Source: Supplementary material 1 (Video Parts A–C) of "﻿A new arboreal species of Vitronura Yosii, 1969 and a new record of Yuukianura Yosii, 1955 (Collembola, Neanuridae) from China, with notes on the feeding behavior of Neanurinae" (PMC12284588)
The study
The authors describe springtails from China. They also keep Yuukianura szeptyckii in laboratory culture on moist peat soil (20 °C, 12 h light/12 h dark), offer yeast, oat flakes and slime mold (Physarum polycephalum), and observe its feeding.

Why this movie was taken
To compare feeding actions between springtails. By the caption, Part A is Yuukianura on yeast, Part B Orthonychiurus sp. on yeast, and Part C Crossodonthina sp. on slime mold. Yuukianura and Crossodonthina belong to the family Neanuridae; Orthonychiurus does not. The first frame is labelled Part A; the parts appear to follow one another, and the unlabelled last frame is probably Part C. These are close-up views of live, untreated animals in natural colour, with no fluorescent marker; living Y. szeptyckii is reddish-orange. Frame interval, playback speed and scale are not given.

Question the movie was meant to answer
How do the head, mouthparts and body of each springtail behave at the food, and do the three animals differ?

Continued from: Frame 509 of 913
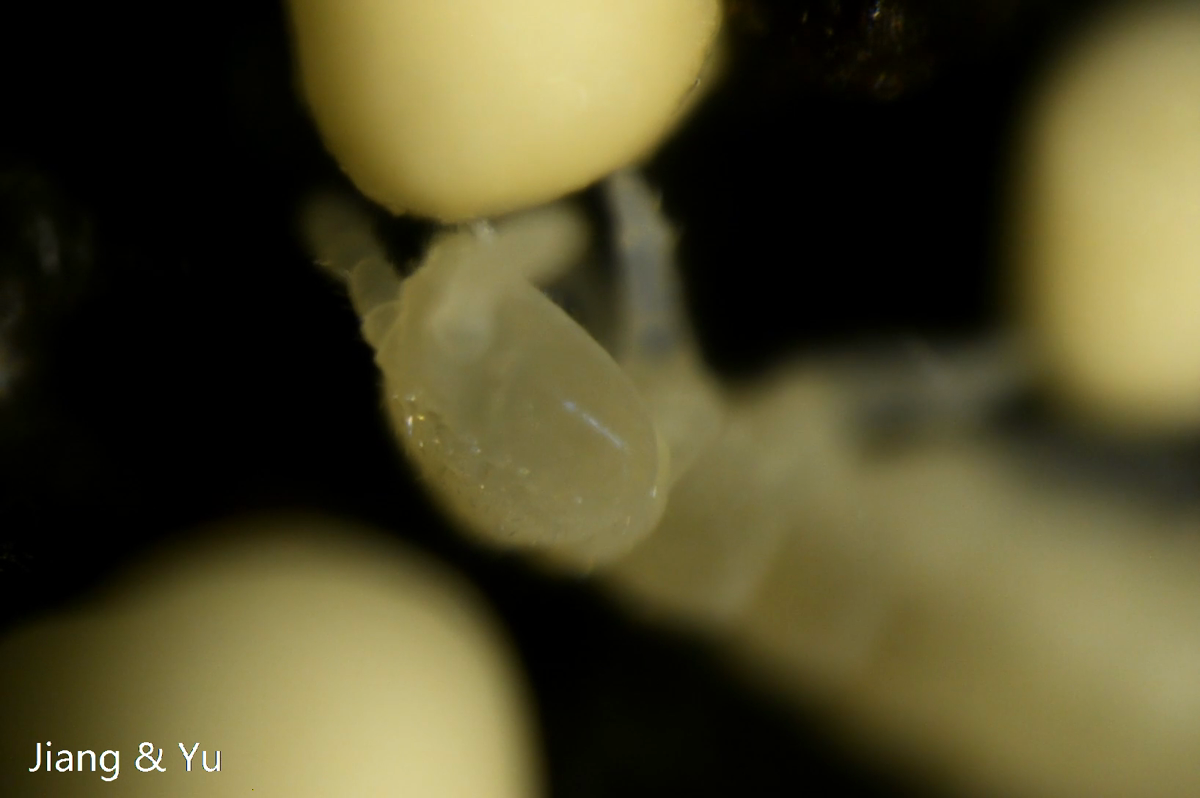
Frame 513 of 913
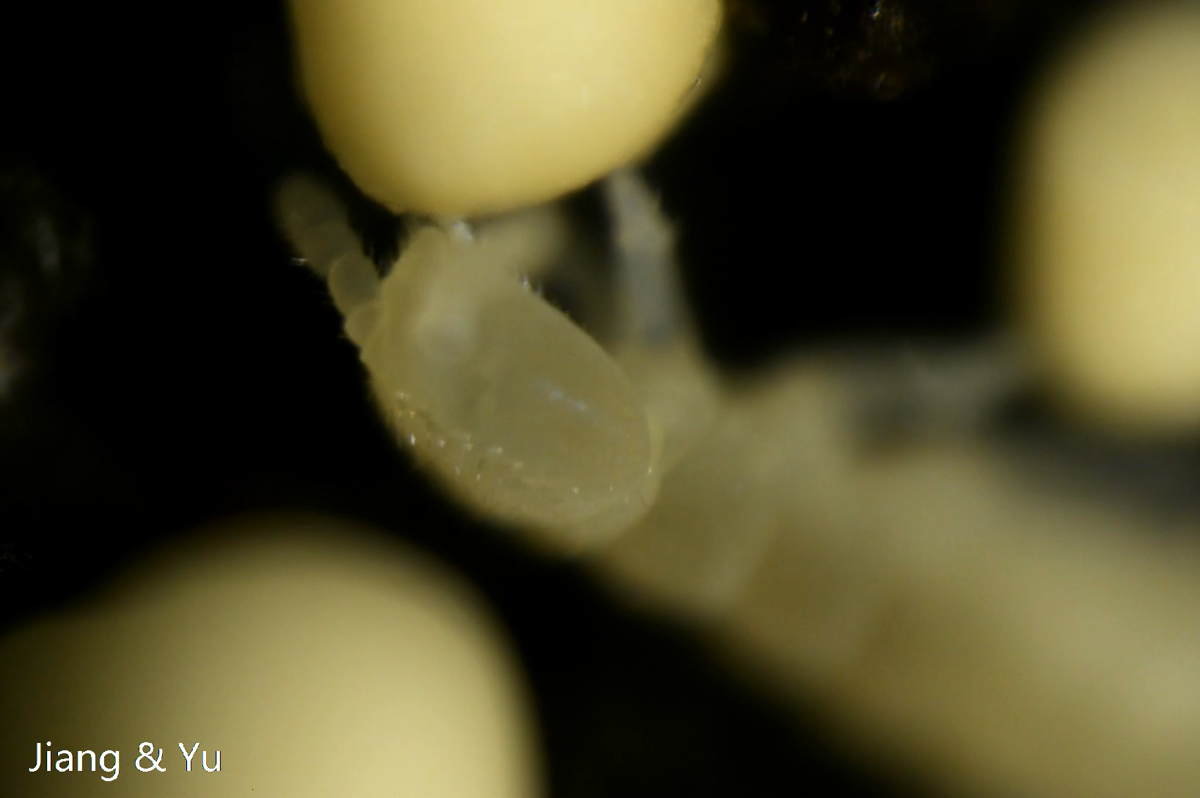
The *Orthonychiurus* makes a very quick release-and-return stroke and sets its mouth down at a slightly different place on the yeast. Its head dips first, opening a slight gap and smearing the bristles into short streaks, then rises and shifts toward the near-antenna side within another frame or so. The mouth tip ends back at or very near the granule, a little to that side of its earlier contact.

The raised leg holds still, but the front of the trunk jumps forward with the head over about half the distance, so body and neck probably drive the stroke together over a fixed foothold. The head also rolls or turns: the near antenna comes clear while the second antenna slips partly behind the front of the head, undoing the tilt seen just before.

This release opens a smaller gap than the earlier ones, and the sideways return favours repositioning, perhaps between bites, over a long pause to swallow. A tug to detach food is also possible, but no fragment or moving mandible is visible.

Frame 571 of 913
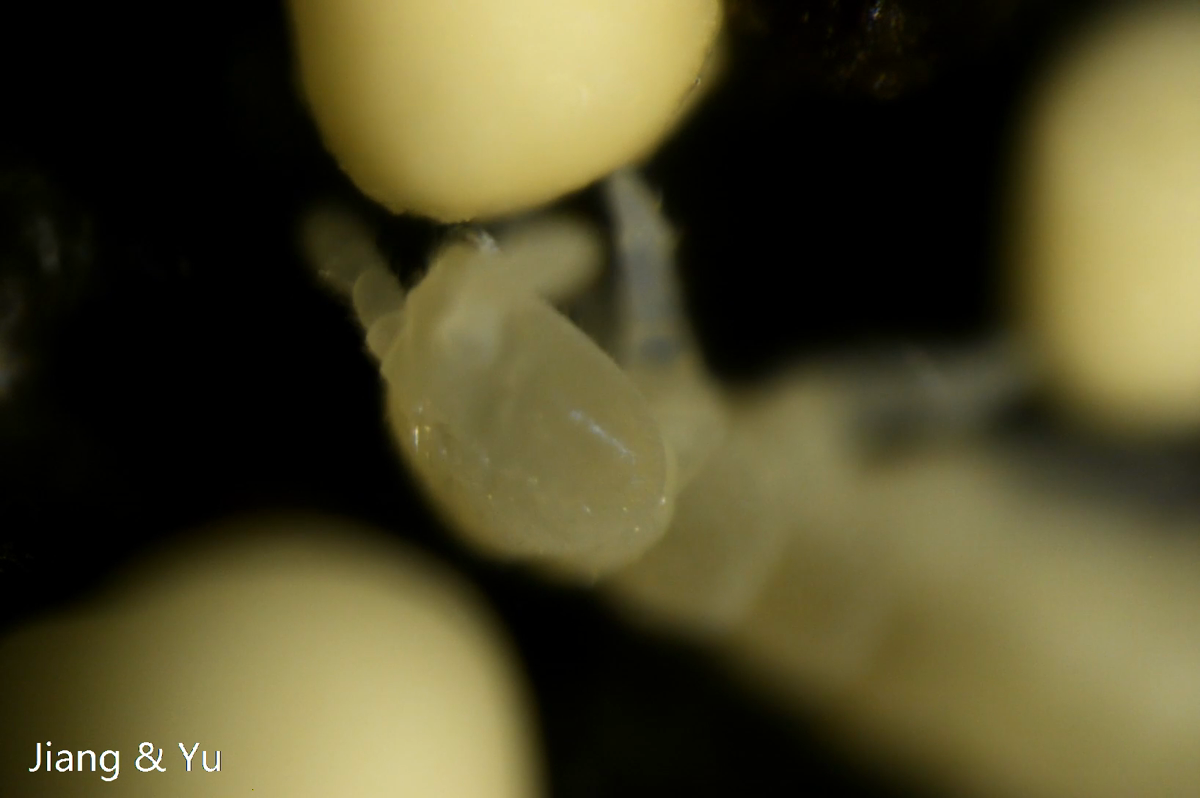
The *Orthonychiurus* keeps its mouth at or very near the yeast for most of this interval while its head slowly turns, backs away and slides toward the raised leg, and then it releases again. The mouth tip travels a short way along the granule in the same direction, largely undoing the quick sideways return seen before. The second antenna swings clear across the front of the head, partly in one small quick turn near the middle of the interval. The final drop is much faster: the bristles smear into short streaks as a narrow gap opens.

This is the longest draw so far, and it repeats the order of every earlier undisturbed bout: slow withdrawal, then quick release. Neck and forebody probably draw the mouthparts across a small patch of food before resetting them, because the front of the trunk moves back with the head while the raised leg stays fixed. This makes contact less fixed to one spot than I suggested earlier. Hidden mandibles may bite meanwhile, but no clear bite mark or fragment shows it.

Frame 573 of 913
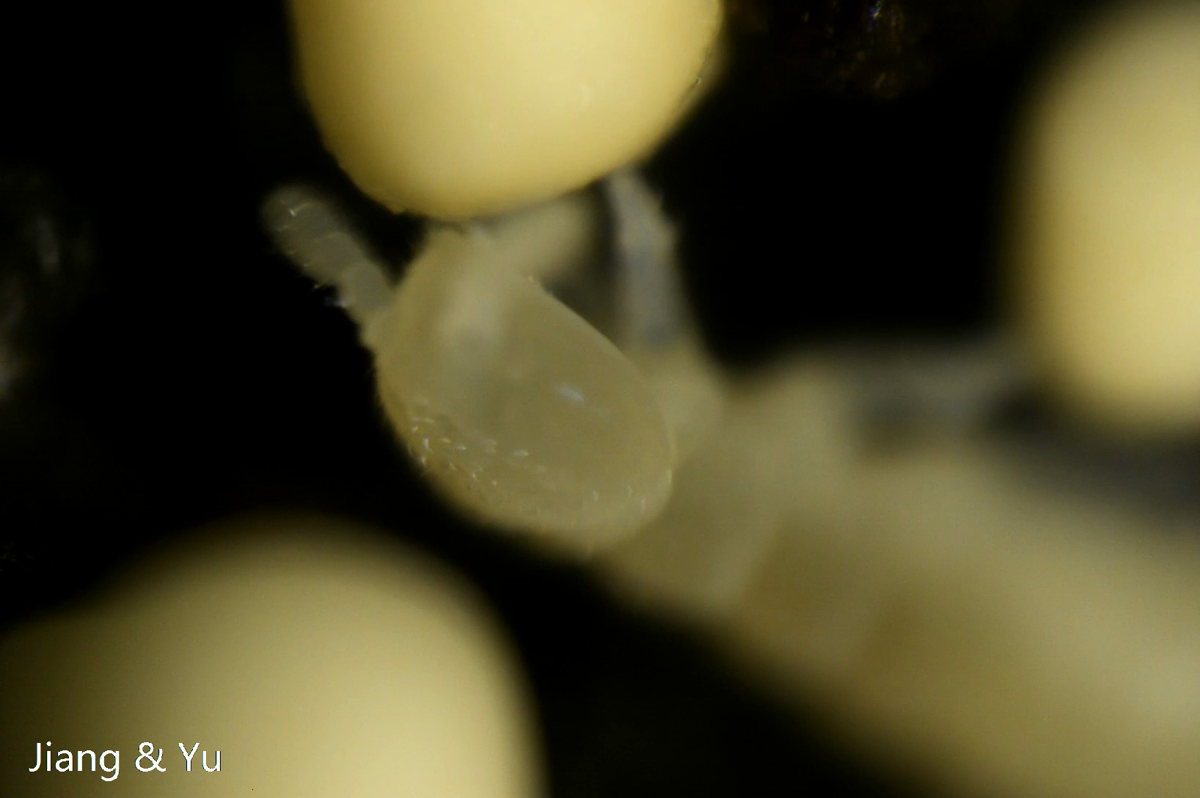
The *Orthonychiurus* turns the release into a very fast return, rolling its head and setting its mouth region back at or very near the yeast; about two-thirds of the stroke is done within two frames. The front of the head shifts toward the near-antenna side and the narrow gap closes. The near antenna swings outward into focus, showing its bristled segments, while the second antenna slips partly behind the head.

A fast return has ended each slow draw in this sequence, usually with some shift or roll toward the same side, so slow drag and rapid reset now look like a repeated cycle, though its length varies. Neck muscles probably rotate the head back to a starting angle for another bite or scrape, while trunk and legs carry the forebody forward over the fixed foot. Stored elastic strain in neck or legs might help, but that is a guess.

The bristly mouth tip becomes harder to see as the head rolls, so exact contact is uncertain, and neither mandible movement nor a detached fragment is visible.

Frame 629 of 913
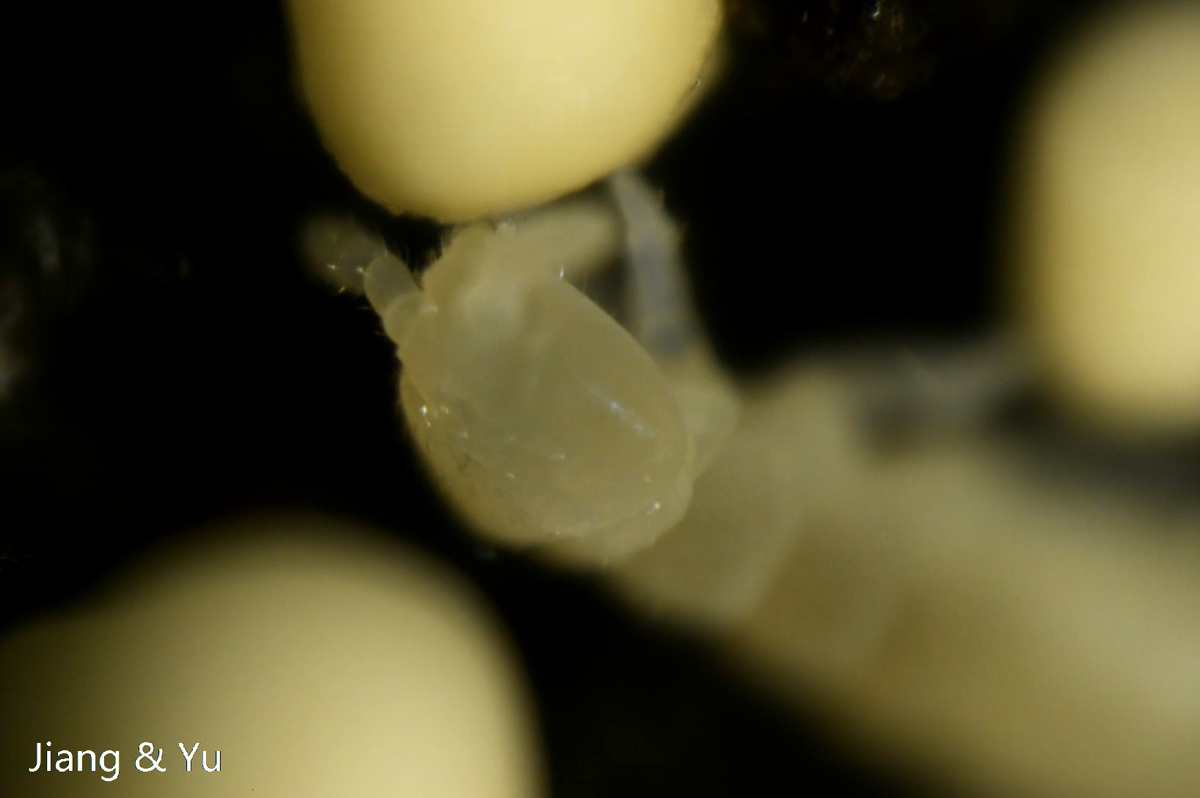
The *Orthonychiurus* begins another slow draw across the yeast, the latest in a long series of gradual withdrawals that each follow a quick return. The return first finishes: the second antenna recedes further behind the head, and the bristly mouth tip comes into view at the granule. The head then turns, backs away and slides toward the leg, with one small quick turn partway. The second antenna swings clear across its front, the near antenna foreshortens and blurs, and the mouth tip shifts the same way along the food.

The strong fast returns have come about 30 to 60 frames apart, so the cycle is regular in form but not in period, and no release closes this one yet. Neck and forebody probably sweep the mouthparts over a small patch together: the leg and granule stay almost put, while the front of the trunk follows the head. Mandibles could be biting or scraping along the way, but nothing inside the translucent head moves separately from the head itself; the pale round area at its front is the base of the second antenna. No bite mark or fragment appears.

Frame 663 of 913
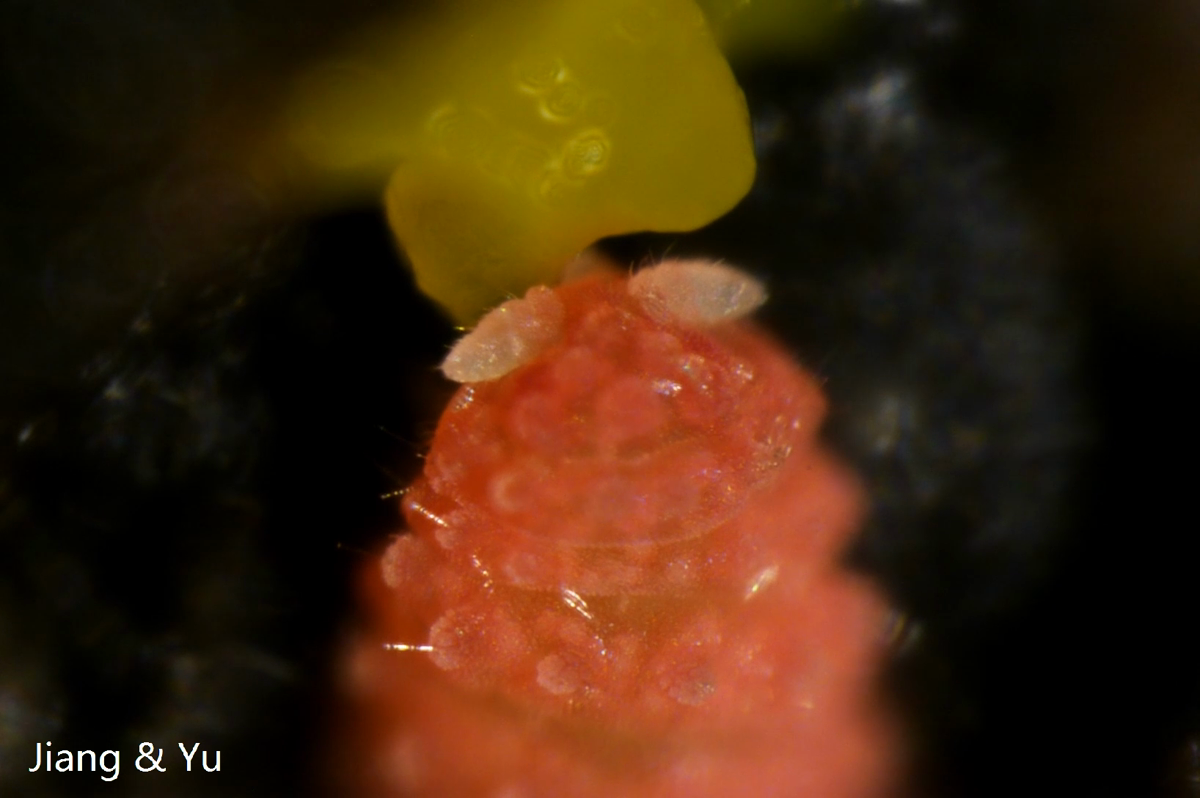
The movie cuts to *Crossodonthina*, confirmed by its title, so whether the *Orthonychiurus* ended its last slow draw with a quick release stays unseen.

The *Crossodonthina* holds its head almost motionless against a soft lobe of *Physarum*. Its tuberculate, bristled head and trunk nearly keep their place, and its short antennae angle out to the sides rather than probing. A small pale projection between the antennae meets the lobe's indented edge and may be the mouth region, though the true opening probably lies hidden under the head. The plasmodium hardly deforms and does not visibly shrink.

The only clear movement is a slow settling: one antenna and the nearby head surface sink very slightly while the substrate stays still, as if the head were easing back or rolling by a small amount. No part of the head brightens and darkens rhythmically, so the pharyngeal pump, if it is working, does not show through the cuticle. Such stillness contrasts with the strokes of both yeast feeders and fits fluid uptake from soft, wall-less plasmodium; intake itself is not visible.

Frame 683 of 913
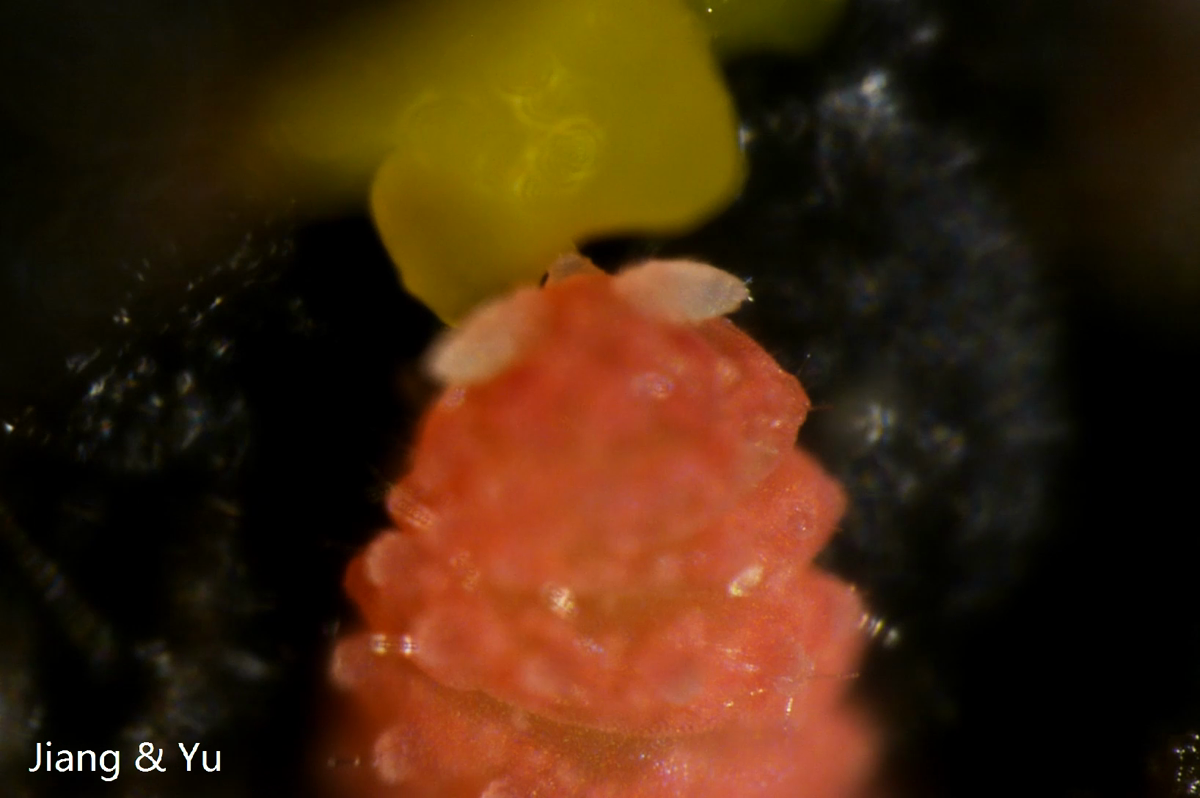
The *Crossodonthina* keeps its mouth region pressed to the *Physarum* in one place, with no stroke or withdrawal. The focus moves to a lower level, bringing the pale projection between the antennae into view as a short, blunt cone whose tip meets the lobe's underside. This strengthens its reading as the mouth cone and shows that it points forward into the food, less hidden than I suggested. A small dark gap beside the cone is probably revealed by the refocus rather than opened by movement.

Head, antennae and lobe otherwise hold nearly the same arrangement, so neck and trunk muscles are probably just maintaining position. The stillness still fits sucking fluid plasmodium through a fixed contact, with slender mouthparts perhaps working inside the cone, but neither their movement nor any flow is visible.

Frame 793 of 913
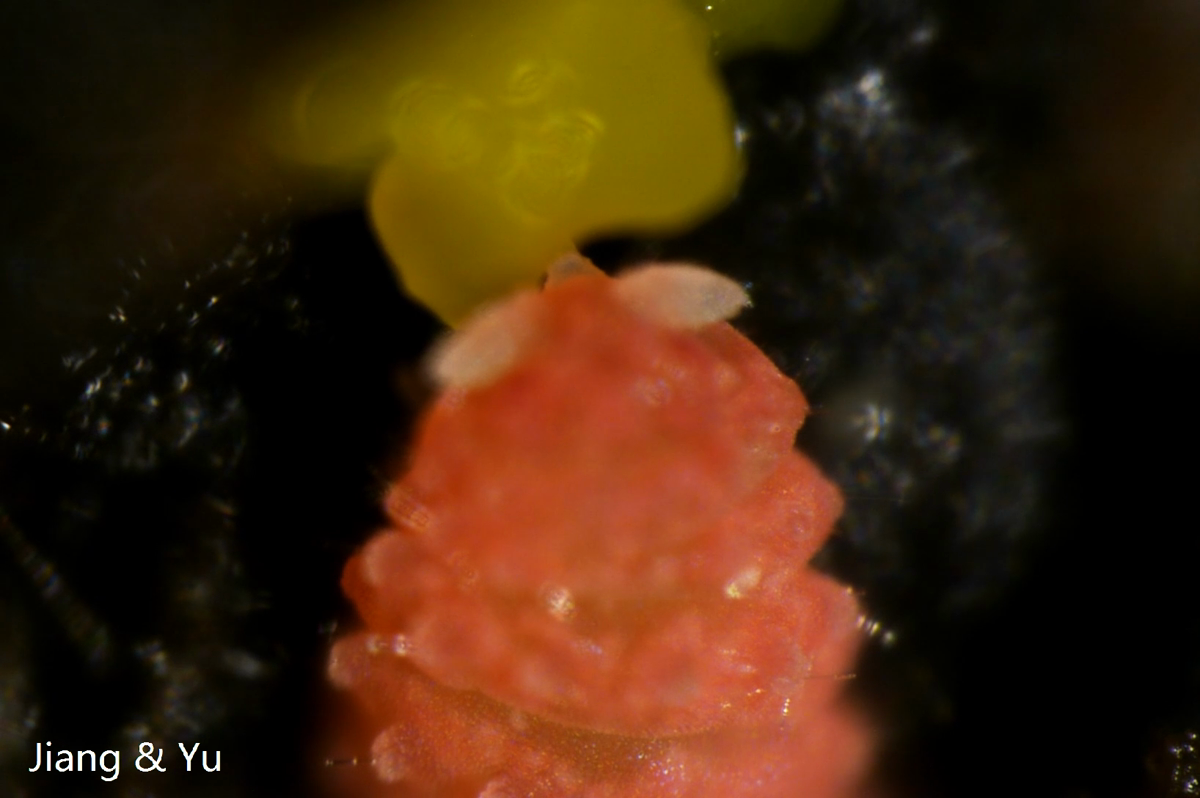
The *Crossodonthina* stays anchored to one feeding spot through this long interval. Its mouth cone keeps its tip at the underside of the *Physarum* lobe, while head and antennae hold almost the same pose apart from a very slight settling back. No push, slow draw or release appears, so the contrast with the *Yuukianura* and the *Orthonychiurus*, which both drew back slowly and returned fast on yeast, now rests on a longer observation. Steady contact still fits fluid uptake, with any stylet movement or pharyngeal pumping hidden inside the head, where no repeated pulsing shows.

The plasmodium is the part that changes most. The ring-like highlights on its surface rearrange gradually while focus and substrate hold nearly steady: the central ring first widens toward the mouth, then breaks up as another brightens farther from the head. Its surface is therefore probably flexing slightly. *Physarum* is known to drive its streaming with actin-based contractions (PMC13635908), which could explain this; withdrawal of cytoplasm by feeding is another possibility. The lobe's outline hardly changes, so measurable loss of food is not shown.

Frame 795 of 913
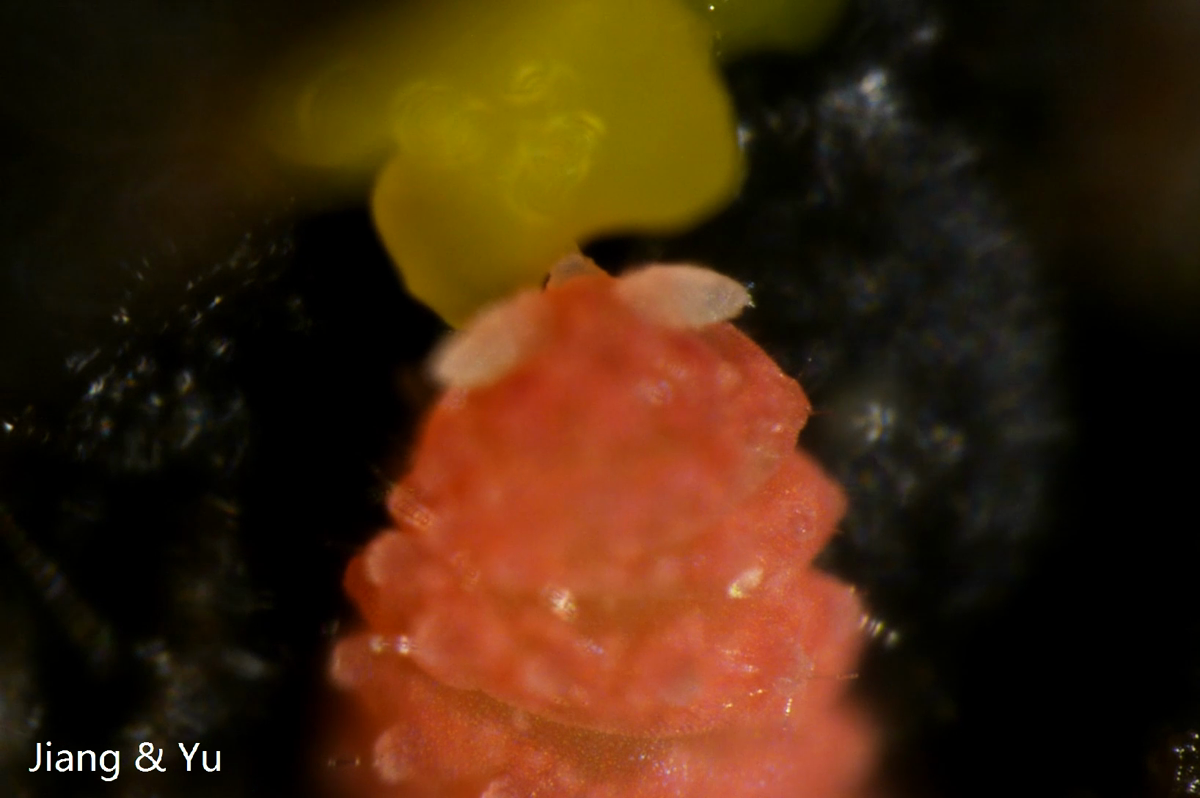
The *Crossodonthina* holds its feeding posture with no visible action of its own. Its mouth cone still meets the underside of the *Physarum* lobe, with the same small dark gap beside it and both antennae angled outward. Head, plasmodium and substrate all shift together by a tiny amount, so this is movement of the view rather than a push by the animal.

The stillness is modestly informative, because the *Orthonychiurus* could complete a release and return in about two frames, and no such quick stroke occurs here. Muscles of the neck and trunk are probably just maintaining the contact. Stylets or a pharyngeal pump could be working inside the head, but neither is visible. The plasmodium's highlights keep their arrangement as they move with the view, so this short interval adds no evidence for either contraction of the plasmodium or removal of its cytoplasm.

